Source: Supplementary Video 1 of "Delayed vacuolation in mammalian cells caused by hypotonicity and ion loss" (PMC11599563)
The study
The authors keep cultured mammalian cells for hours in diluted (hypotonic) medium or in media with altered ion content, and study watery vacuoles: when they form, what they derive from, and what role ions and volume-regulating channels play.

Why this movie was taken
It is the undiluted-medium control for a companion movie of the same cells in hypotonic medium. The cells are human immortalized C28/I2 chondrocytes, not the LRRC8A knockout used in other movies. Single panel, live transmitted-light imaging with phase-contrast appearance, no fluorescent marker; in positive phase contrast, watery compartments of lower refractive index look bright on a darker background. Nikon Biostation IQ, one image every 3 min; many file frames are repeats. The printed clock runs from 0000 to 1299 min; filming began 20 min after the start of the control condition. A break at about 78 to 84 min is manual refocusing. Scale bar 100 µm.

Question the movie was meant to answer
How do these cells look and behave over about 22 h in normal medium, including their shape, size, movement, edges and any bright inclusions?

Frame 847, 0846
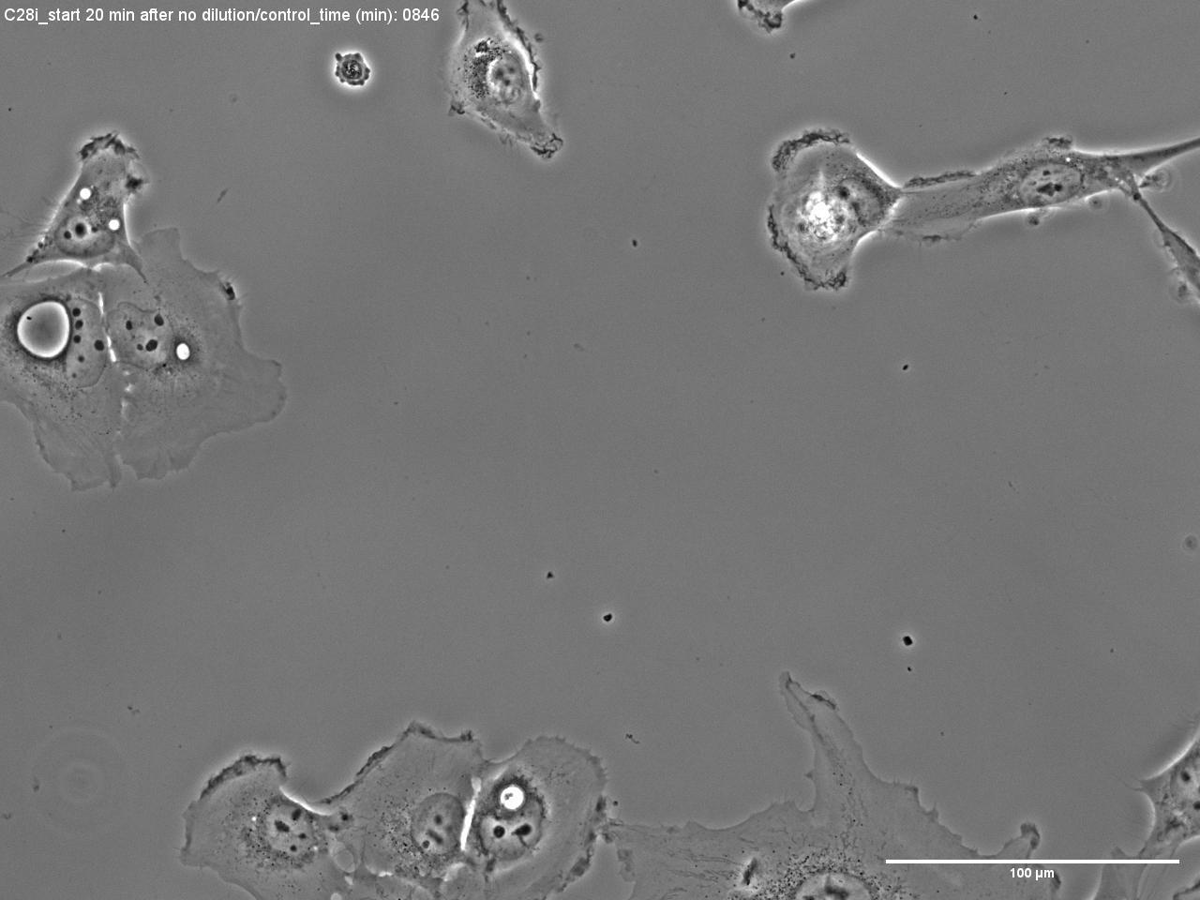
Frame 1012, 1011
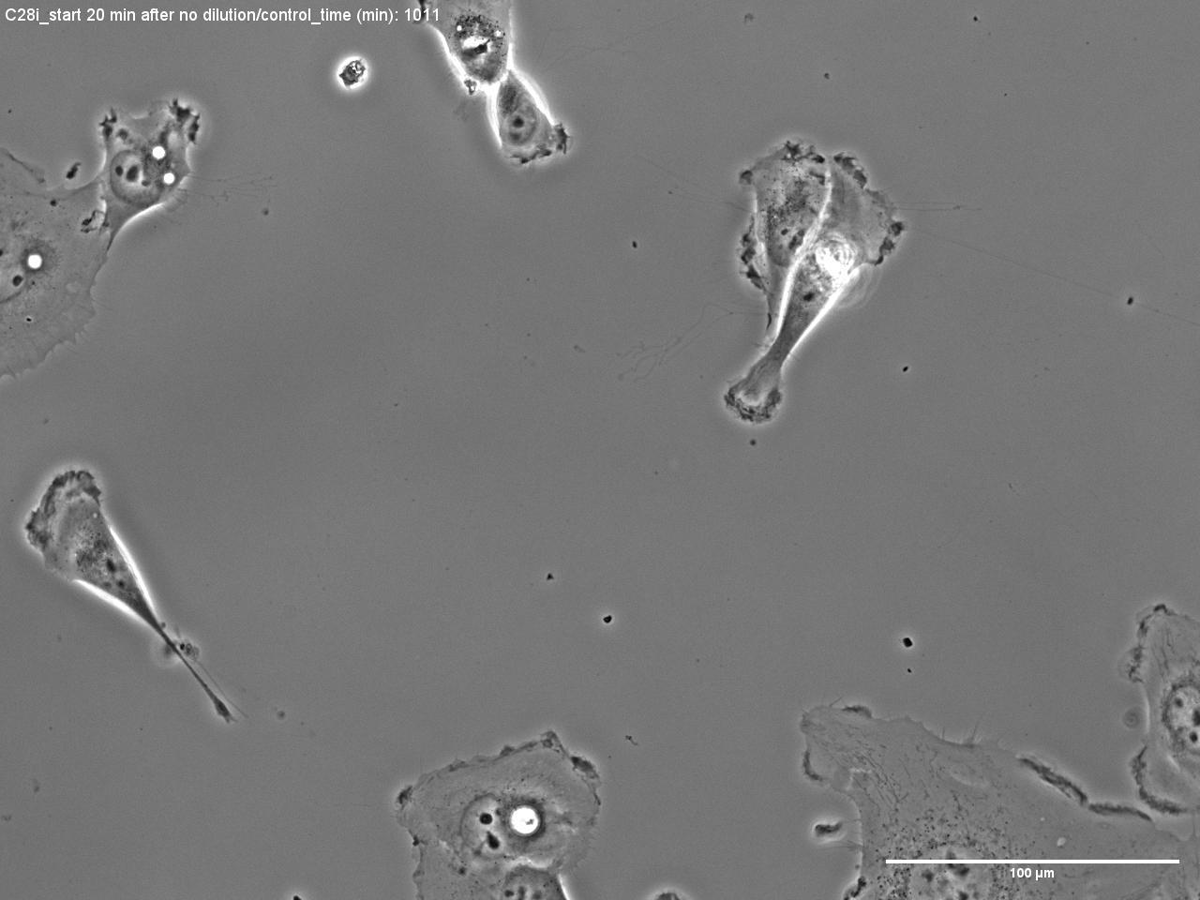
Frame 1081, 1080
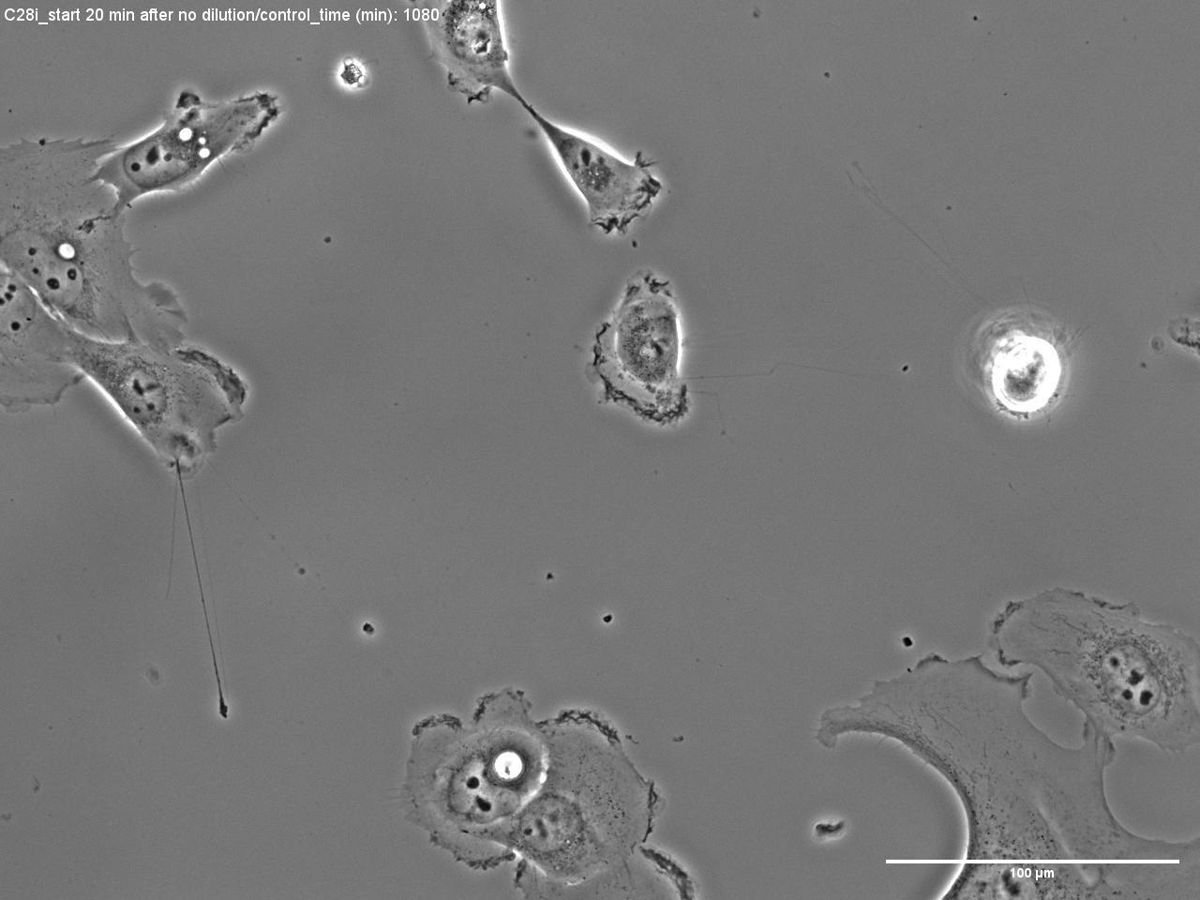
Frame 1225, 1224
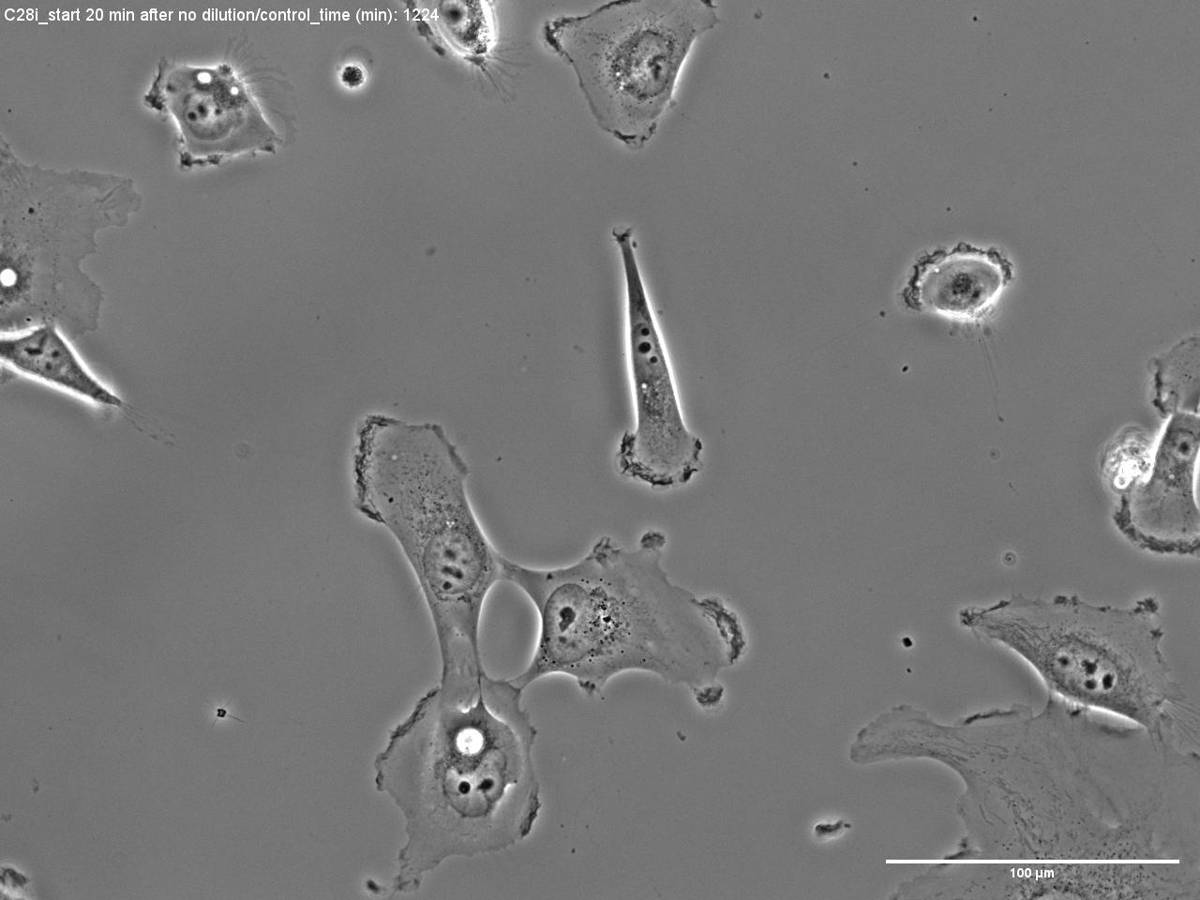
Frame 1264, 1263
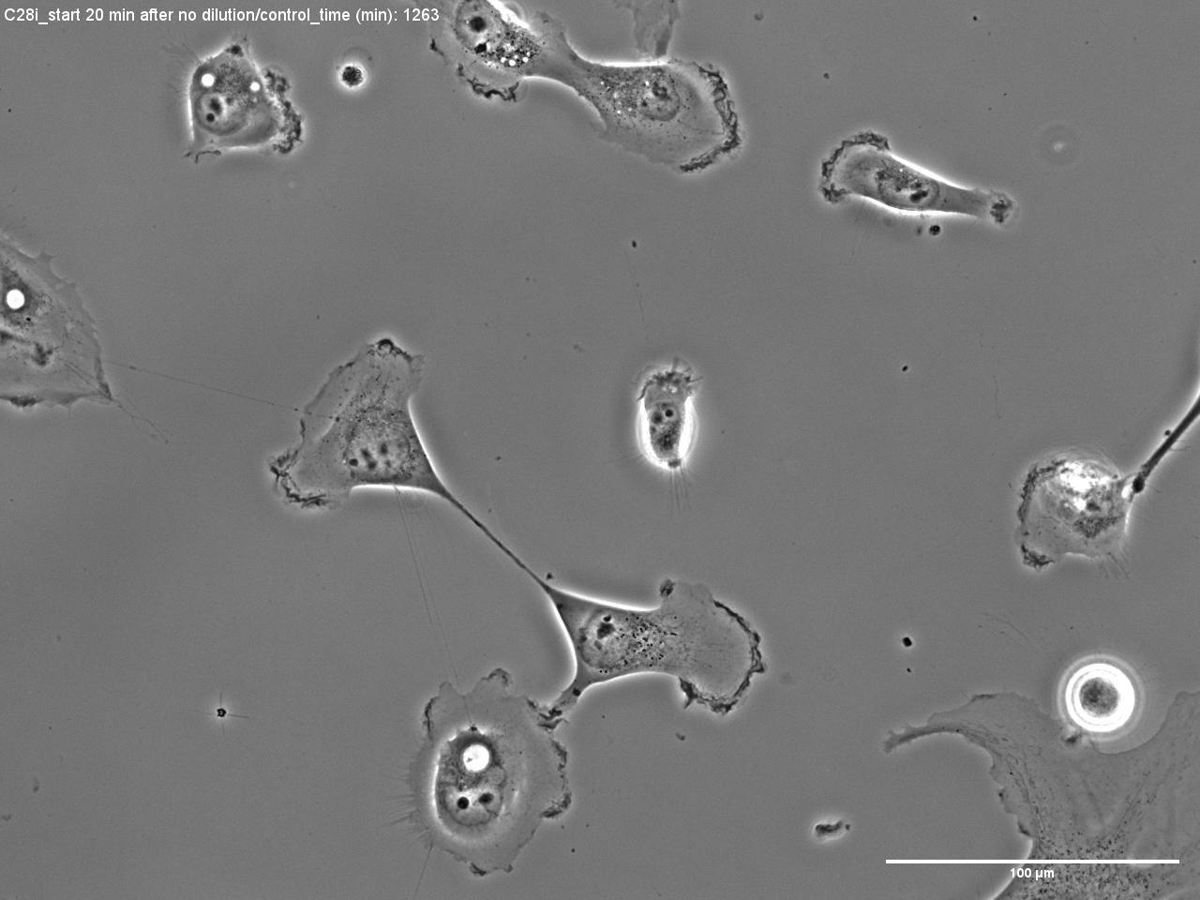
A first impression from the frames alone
A living cell tows a corpse for hours and divides with it, but the corpse stays outside. Seen: contact comes at about 804 min and the cell margin surrounds the debris by 846. The debris then travels with the host over about 65 µm and back. The host rounds by 1080 and cleaves at 1113–1119, after a round phase similar to other mitoses. During and after cleavage the debris is a separate haloed body, and it then moves with one daughter, alternately over its body and bulging from its rear. Inference: tethering without completed uptake, or uptake that stalled or was released at mitosis, when uptake is generally low. Either would show a long-lived corpse–cell bond that survives cortical rounding and is inherited by one daughter.

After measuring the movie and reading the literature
Cell carries a corpse through its own division
In one filmed case, a crawling human cartilage-line cell picked up a dead neighbour, carried it for about 4.5 hours and divided with it, after which the debris lay beside the daughters and one of them kept it until filming stopped.

The event is real, and it is one event: 1 of 1 dead cell followed from death to division of its carrier. A test of inside versus outside before division is missing and cannot be made from single-plane phase contrast.

A small cell rounds and blebs between frames 445 and 484 and then sits for more than five hours as debris, moving 0.2 µm net over 700-799. At 802-805 the ruffle of a migrating neighbour touches it, and by 838-847 the host's front lies beyond it. Debris and host move together: 64 µm away by 937, back to about 7 µm from the start by 1018, and away again. No hand-over was seen. The host rounds at 1081 and cleaves at 1114-1117, within the wide range of other mitoses here. The debris lies between the daughters, then goes with one of them to the last frame.

After division it is outside by outline: a separate haloed body beside both daughters. Before division the evidence is mixed. For outside: it bulges from the host outline at 880-901 and 1075-1078, and shifts around the round host at 1111-1117. Against: cytoplasm surrounds it in projection at 850-874, and it looks enclosed at 1066-1069. Its fine detail drops from 16.6 to about 11 while a fixed speck stays sharp, but the drop does not reverse after division, so it cannot decide the question. I infer a corpse carried on the upper surface by adhesion, with an open cup as the main rival.

The first reader's 'inherited bond that survives rounding' goes further than the data. Attachment did outlast rounding once, but sticky debris staying with the nearer daughter needs no inheritance mechanism.

Carrying without division repeats clearly in 1 of 2 other movies: a knockout cell carried debris of unseen origin for about 930 tracked minutes. In the hypotonic movie a remnant merged with a cell and faded, which fits uptake at least as well. A dividing carrier was found in 0 of 2; crowded clusters could not be followed.

The source paper does not mention it. The nearest opened work shows amateur phagocytosis rising through the cell cycle, with dead cells inside mitotic cells; astrocytes gathering corpses is the next. What remains new is the live sequence itself, seen once. I rate it a new case of a known kind, of modest interest.

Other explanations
1. Open or stalled phagocytic cup, never sealed (about 20%). For: the margin surrounds the debris at 835-850; this resembles the early stage of amateur phagocytosis. Against: no lasting cup rim is resolved and the debris moves round the host. It grades into the best explanation.
2. Sealed uptake, then release at mitosis (about 8%). For: looks enclosed at 850-874 and 1066-1069, separate after 1090. Against: a body of roughly 20 µm would have to leave intact within about 10-25 min, and it already bulged out at 880-901 and 1075-1078.
3. Internal throughout, or under the cell (about 5%). Against: separate outlines after division. The focus data do not exclude it.
4. Not a corpse, or a different body (about 2%). Against: continuous following, blebbing at 445-484, and more than 5 h without net movement.
Focus drift, repeated frames and splices do not explain the event.

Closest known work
Nearest opened: PMC7864402 (passages). Same: adherent human non-professional cells with homotypic dead cells, low uptake by mesenchymal lines, and mitotic cells holding dead cells ('up to one third of the mitotic cells', with drug treatment). Differs: complete internalisation in stained stacks; the passages read do not follow an external corpse live through cleavage. What is left as new: the live sequence pickup, carrying, division, one daughter, seen once.
PMC3312890 (passages). Same: living astrocytes adhere to whole corpses in time-lapse, pull them to the cell body and store what they ingest. Differs: those cells do not migrate and do engulf; no division in the passages read.
PMC3728300 (passages). Same: tethering separable from engulfment, including in HeLa. Differs: assays of up to 1 h, cold to block uptake, no carrying or division.
PMC5299216 (abstract opening only): beads on the 3T3 lamellipodium carried rearward by actin; bead scale.
PMC1750924 (abstract opening only): one-daughter inheritance of internal protein aggregates; different cargo.

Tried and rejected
Field defocus: rejected with the fixed speck; a first speck measurement cut the speck at the window edge and was redone. Blur as proof of a dorsal position: dropped, because the value did not recover after division and loss of the basal lumps alone could lower it. Automatic tracking through mitosis slips onto the host and was replaced by inspection. The S3 tracker jumped to the printed label late in the movie (seen at 1294), so nothing after 1231 is used. Hand-over to another cell at 931-1000: not seen at 3-9 min spacing. A second corpse-bearing division in S3: not resolvable. S2 as a clear repeat: withdrawn, since the remnant faded. The small shrinking fragment at upper left of the main movie was untouched by cells in the frames viewed, so it is no control.

